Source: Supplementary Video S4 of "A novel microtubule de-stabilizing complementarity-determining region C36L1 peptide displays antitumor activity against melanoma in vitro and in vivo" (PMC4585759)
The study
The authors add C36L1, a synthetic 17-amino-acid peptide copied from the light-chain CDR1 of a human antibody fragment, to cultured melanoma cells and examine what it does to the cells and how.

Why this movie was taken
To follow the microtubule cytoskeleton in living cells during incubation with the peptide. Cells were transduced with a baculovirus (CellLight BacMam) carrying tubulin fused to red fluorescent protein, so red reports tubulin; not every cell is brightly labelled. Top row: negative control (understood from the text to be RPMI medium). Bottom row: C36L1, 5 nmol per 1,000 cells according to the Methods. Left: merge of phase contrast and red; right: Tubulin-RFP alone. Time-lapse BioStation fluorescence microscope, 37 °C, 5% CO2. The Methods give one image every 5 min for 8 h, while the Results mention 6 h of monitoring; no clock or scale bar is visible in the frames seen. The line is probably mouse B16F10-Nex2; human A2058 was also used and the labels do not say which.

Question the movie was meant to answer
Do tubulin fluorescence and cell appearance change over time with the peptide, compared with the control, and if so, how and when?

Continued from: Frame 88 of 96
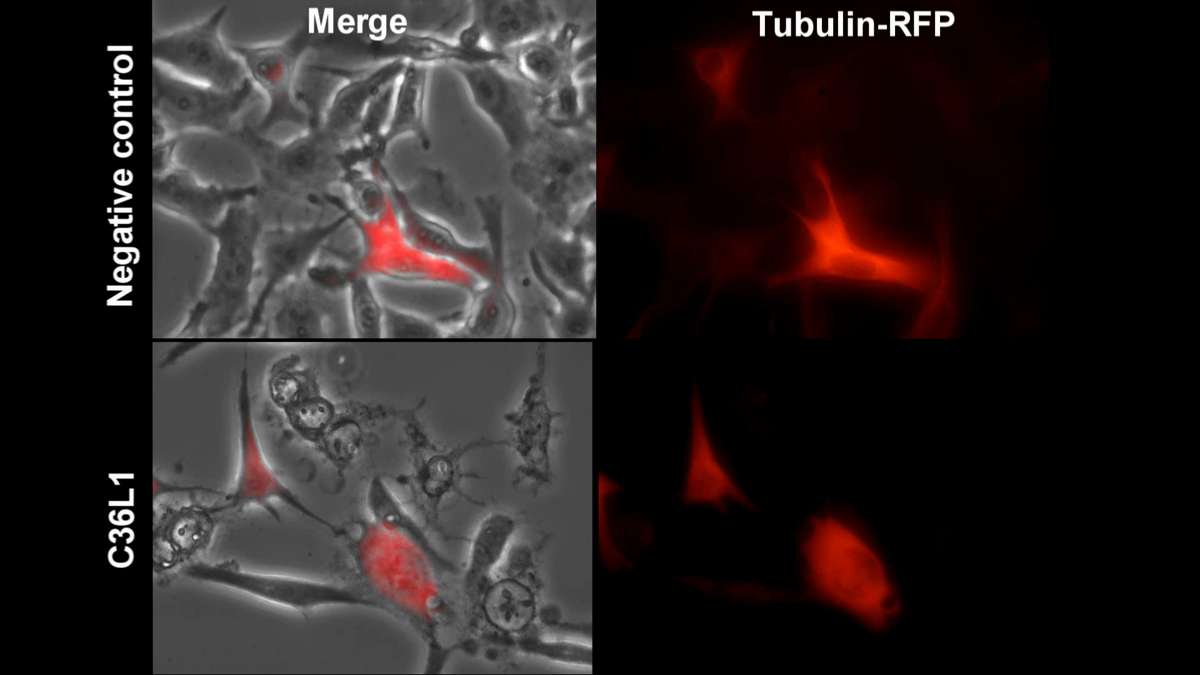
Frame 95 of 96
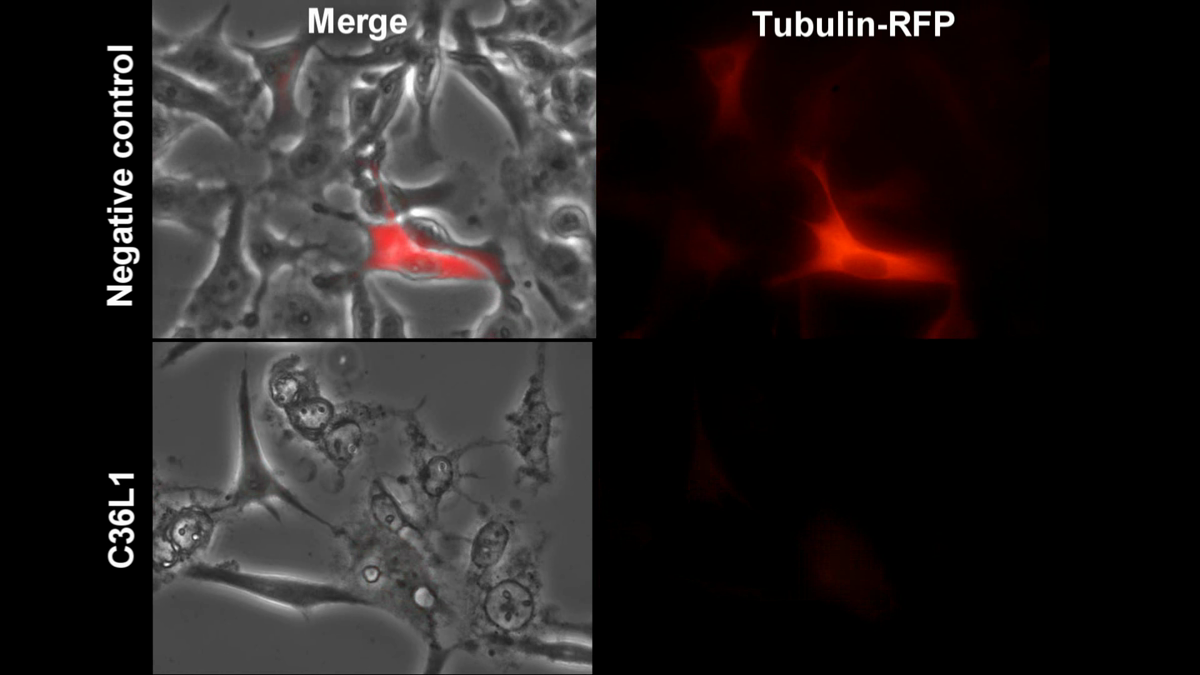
The C36L1-treated culture now nears complete failure, but the final loss of tubulin signal cannot be read cell by cell. The large cell loses its clear tubulin outline and flattens into a pale, granular remnant with two round, refractile bodies, one of which briefly shows as a tubulin-bright spot, perhaps a bleb still holding cytoplasm. Two unlabelled neighbours collapse around sharply outlined nuclei, one as the fading starts and one as it ends. These shape changes are real injury, and membrane rupture with leakage is likely in the large cell.

The fading itself is shared. The large cell, the smooth spindle-shaped cell and the elongated cell along the bottom all fall to about 0.6 to 0.7 in one image update and then to about a fifth in the next, although only the large cell has blebbed and the other two keep their smooth, dark outlines. One common factor in intact and dying cells points to weaker excitation, exposure or display scaling in the treated recording, although simultaneous leakage is not excluded. Only the labelled cell at the edge beside the granular ghost drops much further in the first of these updates, which suggests a loss of its own. The near-black end state therefore does not measure microtubule loss.

Control cells stay intact and motile: the bright cell keeps its tubulin around a clear nucleus as its upper arm thins.

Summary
Melanoma cells crawl, spread and divide by coupling adhesion and actomyosin force to microtubules that fill each new shape. Times assume 5 min per frame; the Results' 6 h would shorten them. The picture changes only every third frame (32 distinct images), so events are dated to about 15 min at best. Control cells remodelled throughout: the bright cell kept changing form with tubulin in its arms and around its nucleus. Unlabelled neighbours rounded, and two probable divisions occurred between frames 22 and 46 (about 1.8–3.8 h).

With C36L1, cells drew in their margins and became nearly static by frame 22–34 (1.8–2.8 h), on thin processes still anchored at their tips. Tubulin signal declined slowly in most labelled cells and later withdrew toward their centres. From frame 46–58 (3.8–4.8 h) individual cells contracted and blebbed. By frame 76 (6.3 h) the rounded pair, its neighbour and the branched cell were ghosts or collapsed around their nuclei, and the pair's tubulin had gone. The large cell blebbed at about frame 88 (7.3 h), and the whole treated field faded almost to black by frame 95 (7.8 h).

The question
Partly. Tubulin fluorescence and appearance both change far more with peptide than in the control. Loss comes in three parts. First, a slow decline in cells without blebs: by frame 58 the large cell and the pair kept about 57% and 49% of their starting signal, whereas the control cell was back at its starting value after an early rise and ended at about 80%. Second, sudden loss in cells that bleb or collapse, clearest in the granular cell (frame 58) and the pair (frames 64–70), where leakage is likely. Third, a shared fall after frame 88 of nearly the same size in intact and dying cells, which looks mainly like a recording change. Retraction and the slow decline overlap, so neither is shown to come first. Later work by the same group describes C36L1 as depolymerising microtubules (PMC6355703); the slow decline and withdrawal are compatible with that, but single microtubules are unresolved, and bleaching, black-level clipping and loss of tagged protein compete. One field and few cells per condition were followed.

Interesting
First, the treated pair's midbody-like arc shrank to a faint dot by frame 22, yet the pair never respread, whereas control daughters flattened promptly. C36L1 may block adhesion or spreading after division. Confidence is low to moderate, from one pair. Test: add peptide to synchronised mitotic cells and image actin, paxillin and midbody markers.

Second, tubulin left the periphery before the large cell blebbed: between about frames 58 and 86 its signal shrank inside a thin attached margin, and the spindle-shaped cell's process emptied while still standing in phase contrast and its body stayed bright. Cytoplasmic retraction or microtubule shortening could do this. Confidence is moderate for the withdrawal, low for the cause. Test: co-express a free fluorescent protein with a plus-end marker at higher resolution, and fix parallel cells for tubulin after extracting free subunits.

Third, dead cells kept sharply outlined nuclei with visible nucleoli (frames 76 and 95), without obvious fragmentation. This suggests membrane rupture, either primary necrosis or a necrotic end to apoptosis. Confidence is moderate for rupture, low for the pathway. Test: image a membrane-impermeant DNA dye, annexin V and a caspase reporter together, with and without caspase or necroptosis inhibitors.

